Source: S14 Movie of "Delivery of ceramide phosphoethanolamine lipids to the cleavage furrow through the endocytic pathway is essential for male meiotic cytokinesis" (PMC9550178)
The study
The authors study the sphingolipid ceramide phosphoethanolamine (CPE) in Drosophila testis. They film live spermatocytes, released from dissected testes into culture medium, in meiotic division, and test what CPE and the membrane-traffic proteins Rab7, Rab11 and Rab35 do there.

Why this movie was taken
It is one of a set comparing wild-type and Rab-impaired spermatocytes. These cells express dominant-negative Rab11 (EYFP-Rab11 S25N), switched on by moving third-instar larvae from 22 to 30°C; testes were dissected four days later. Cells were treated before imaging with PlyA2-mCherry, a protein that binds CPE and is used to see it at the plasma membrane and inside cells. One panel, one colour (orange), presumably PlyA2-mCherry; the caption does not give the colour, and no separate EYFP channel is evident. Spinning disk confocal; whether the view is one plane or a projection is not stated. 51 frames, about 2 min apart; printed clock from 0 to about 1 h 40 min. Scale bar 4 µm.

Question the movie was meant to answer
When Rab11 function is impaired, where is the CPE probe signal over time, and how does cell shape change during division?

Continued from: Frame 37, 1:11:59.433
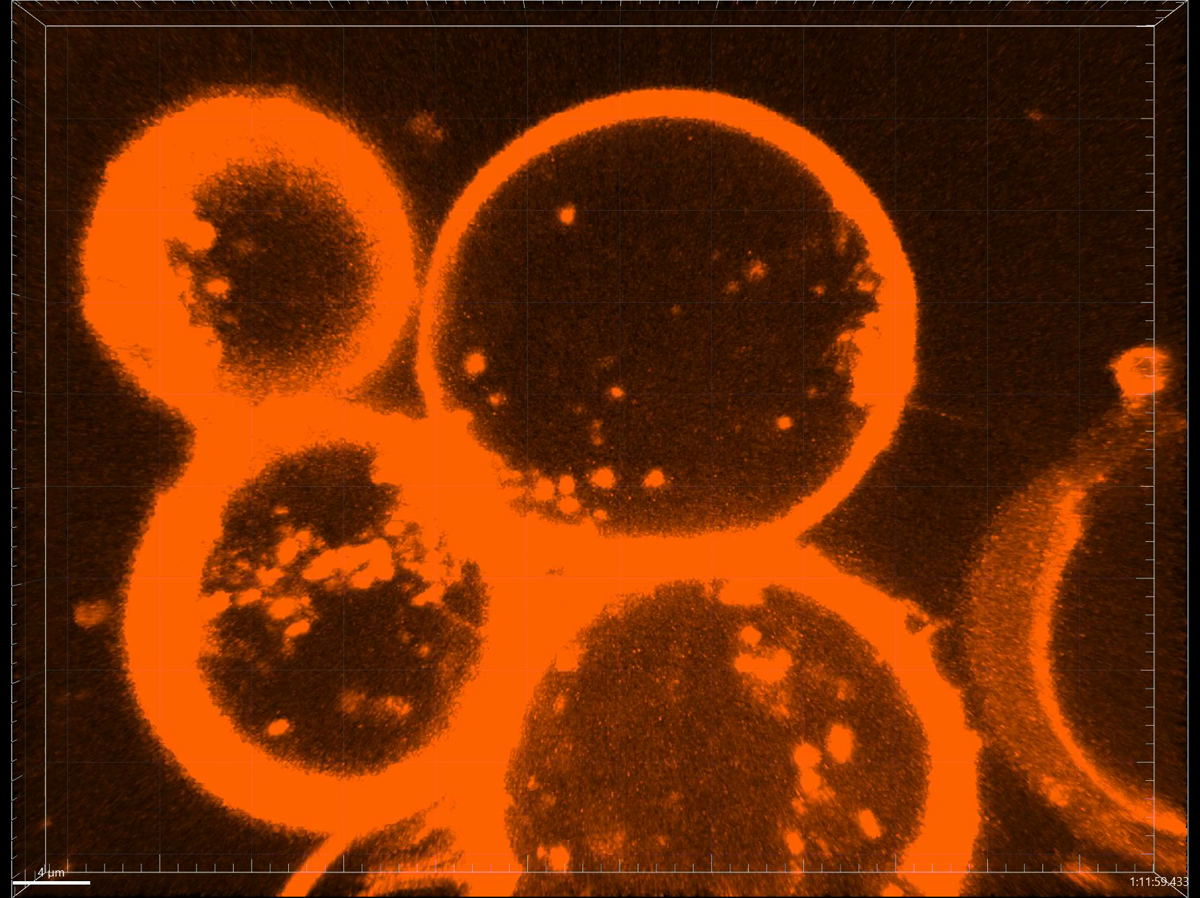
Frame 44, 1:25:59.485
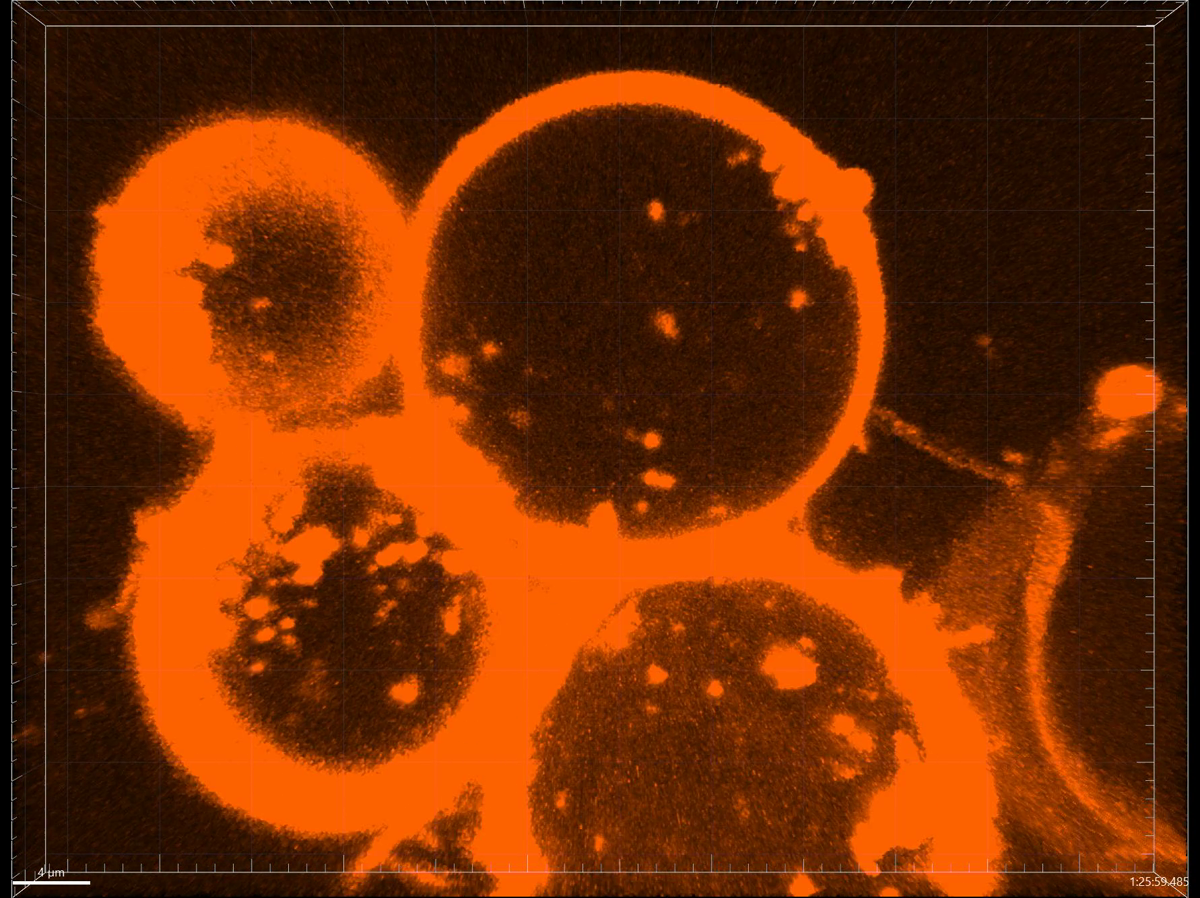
The failed spermatocyte stays a single rounded cell, now about 22 by 21.5 µm inside its rim, with no new furrow 30 minutes after regression. Its ragged PlyA2-mCherry patch persists throughout, so it is more than a section effect. The patch shifts along the membrane mostly before 80 min, then holds its place. From 76 min a knob bulges outward over it, suggesting membrane buckled both inward and outward, perhaps surplus furrow membrane the cell has not recycled. Docked endosomes beneath an adhering fragment could look similar.

The membrane thread returns by 76 min and spans some 8 to 9 µm to the neighbour, so its earlier dimming was probably focus rather than terminal thinning. Its attachment stays nearly put while the patch moves, so the patch may have slid along the cortex, or the cell turned under a mobile tether.

In the lower left daughter, the puncta band loosens into clusters around a clear centre but stays mostly in the half facing its sister, so the shift lasts. The upper daughter's dark interior dwindles to about 8 µm within a broad, blurred rim, while its outline shrinks far less. It is probably tilting or shifting in depth, which makes the apparent seal between the sisters harder to trust. Neither left daughter nor the lower cell divides. Large clumps recur at the lower cell's edge, perhaps continued probe uptake.

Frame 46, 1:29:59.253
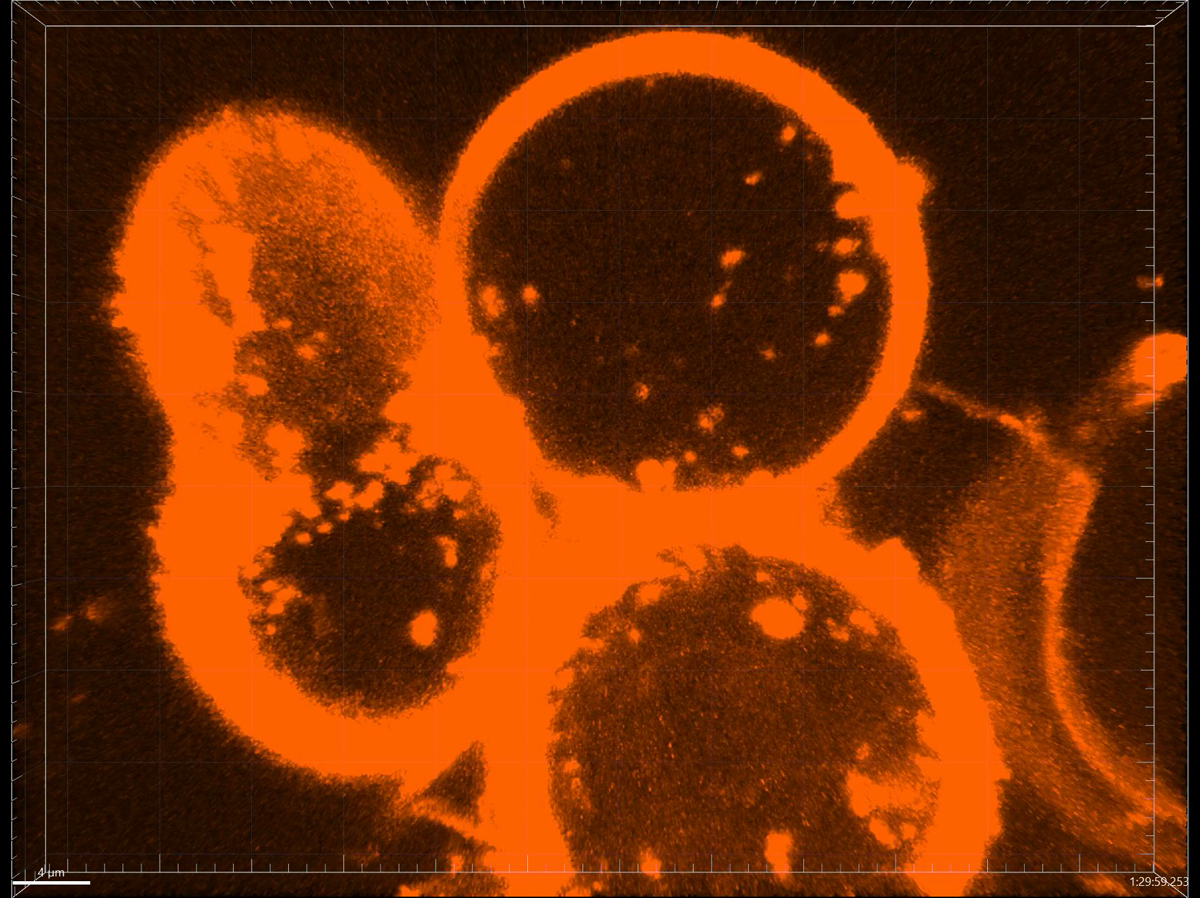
The left spermatocyte's furrow now appears to fail too, about an hour after it seemed closed. The PlyA2-mCherry boundary between its daughters is still there at 88 min, but by 90 min it has given way to a gap about 5 to 6 µm wide, with cytoplasm apparently continuous through it. The outer cleft flattens in the same two minutes and the pair shortens from about 38 to 34 µm, pole to pole. That favours regression over a focus shift, although the upper lobe is blurred and tilted. The deep ingression seen at 30 min was therefore probably never sealed: a narrow bridge may have stayed hidden, then widened once its ring or membrane anchoring gave way. The neighbours thus differ mainly in timing.

The lower lobe's puncta, probably endosomes, lie along the opening, but they were already banded near it, so recruitment is not shown. The earlier failed cell stays round and moves aside, probably pushed by the pair's changing shape. The lower cell remains undivided.

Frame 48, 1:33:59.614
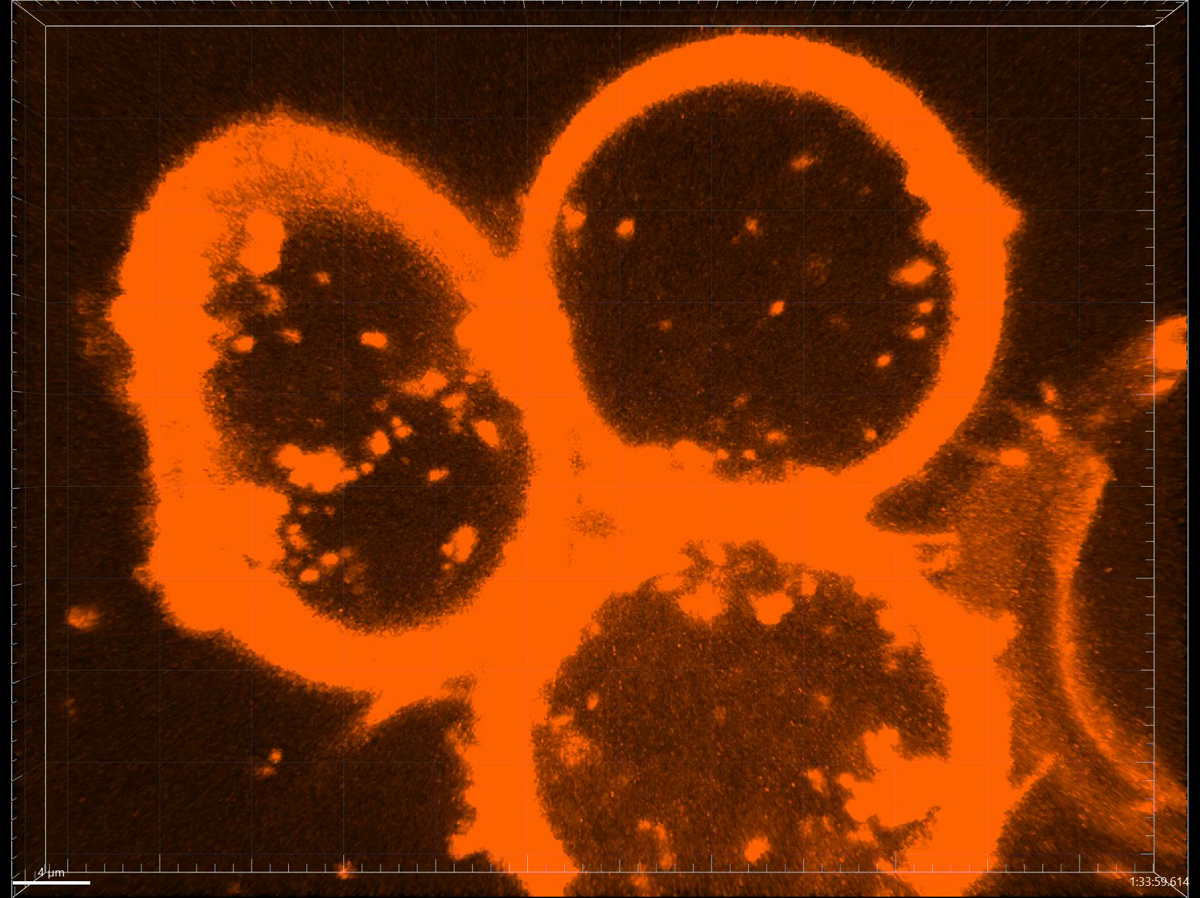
Cytokinesis has now clearly failed in the left spermatocyte too: its two daughters merge into one oval cell as the furrow keeps retreating. The opening widens from about 5–6 µm to roughly 10 µm by 92 min and 12 µm by 94 min, while the whole cell shortens from about 34 to 30 µm. That shape change argues for true regression, although the upper lobe also comes into better focus. From a similar opening the right cell lost its waist within two minutes, so this last step is more gradual, perhaps because residual ring or membrane links yield bit by bit under cortical tension. Two failures in neighbours fit a need for Rab11 to stabilise furrows, but do not prove it.

PlyA2-mCherry still marks blunt shoulders where the furrow was, probably surplus membrane, and a row of puncta lies between them. These may be endosomes or furrow remnants.

The earlier failed cell stays round, shifting about 4 µm away, probably pushed as its neighbour relaxes. The lower cell remains undivided.

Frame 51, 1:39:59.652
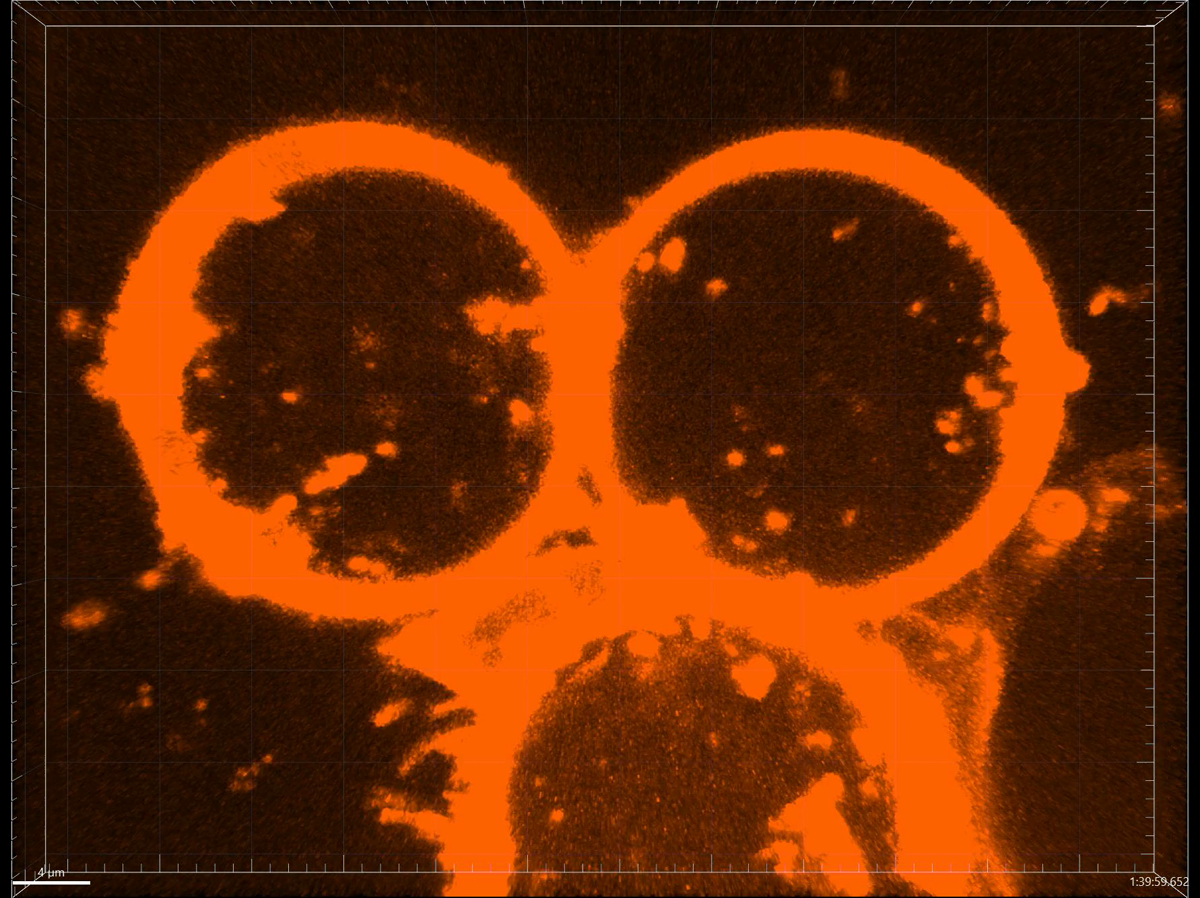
The left spermatocyte completes its regression and ends, like its neighbour, as one nearly round cell. It shortens from about 30 to 28 µm by 96 min and 26 µm now, so relaxation slows as the waist disappears, as expected when cortical tension erases the last asymmetry after a ring lets go. Both cells that furrowed have therefore failed cytokinesis, about 34 min apart. Each is probably binucleate, and both fit Rab11 being needed to stabilise rather than start the furrow.

PlyA2-mCherry marks a finger about 4 µm long, pointing inward from the membrane facing the neighbour, near the former cleft. It is probably leftover furrow membrane, perhaps being internalised. An elongated clump also persists, perhaps clustered endosomes.

In the right cell, the ragged patch now resolves into rounded bodies just inside the membrane, beneath the outward knob, favouring clustered endosomes over simple folding.

The lower cell never furrows in the part that lies in view; spiky probe-rich strands along its edge may be stretched adhesions as it shifts.

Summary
Drosophila spermatocytes divide by stretching along the spindle, pinching with an actomyosin ring and adding membrane around two daughters. Rab11 normally carries recycling-endosome membrane to the surface; here its dominant-negative form should impair that supply.

Two neighbouring spermatocytes start round, elongate from about 4 to 12 min and furrow almost together, narrowing to 9–10 µm bridges by 24 min. The left furrow appears closed by 30 min. The right slows from 32 min, having squeezed cytoplasm into one lobe, and narrows to about 1 µm or less by 44 min. It then reopens to about 4 µm at 50 min and 5.5 µm at 54 min, loses its waist by 56 min, and the cell rounds up. The left boundary opens between 88 and 90 min, then retreats until that cell is also nearly round at 100 min. Both cells therefore start cytokinesis but fail to hold it, probably because ring–membrane anchoring or membrane supply gives way; both are probably binucleate. The lower, brighter cell shows no furrow in its visible part.

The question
PlyA2-mCherry stays around the whole plasma membrane and in internal puncta, probably endosomes. The puncta keep away from both furrows during ingression (12–44 min). In the paper's wild-type movie, probe-marked puncta crowd into the furrow as it becomes deep, and probe-positive Rab11 puncta do so in the EYFP-Rab11 movie. Impaired Rab11 therefore probably blocks delivery of CPE-rich vesicles to the division site. Signal spanning the left division site from 28 min may simply be converging membrane. From 64 min the lower left daughter's puncta shift toward its sister, perhaps late recruitment or cell rolling. Rim saturation, focus changes and the missing endosome marker limit these conclusions.

Shape is clearer: round (0), elongated (12), deeply furrowed (24–44), then regressed (46–56 right; 88–100 left). The wild-type daughters stay apart to the end of their movie, so this failure is not general to culture, light or probe, though two cells are few. Failure is not unique to Rab11: in the Rab35 mutant movie, furrowed cells also regress, although puncta do gather at their furrows. In other work, Rab11 mutants also fail in ring function and furrow maintenance (PMC4631508).

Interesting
1. Late, unequal failure. The left furrow holds for about an hour after apparent closure; the right nearly closes, then reopens within minutes. Rab11 may help stabilise the ring canals in which these divisions normally end. Regression is near certain, the mechanism speculative. Test: film myosin, anillin and septin markers in 3D.

2. Unequal lobes. The right cell's free lobe swells to about 20 µm while the lobe pressed by neighbours shrinks to 12–13 µm. Treated as spheres, the two lobes add up to about the starting cell's volume, so cytoplasm really flows through the bridge. This may strain the ring; pressure as the driver is a guess. Test: measure lobe volumes in isolated and crowded cells, and track cytoplasmic particles.

3. Membrane deposits after regression. The right cell carries a PlyA2-mCherry patch from 68 min, resolving into rounded bodies at 100 min; the left shows an inward finger. Surplus furrow membrane may be internalised, or recycling endosomes stalled. Persistence of the patch is fairly sure, its identity not. Test: image Rab5, Rab7 and a second membrane dye, with and without dynamin inhibition.

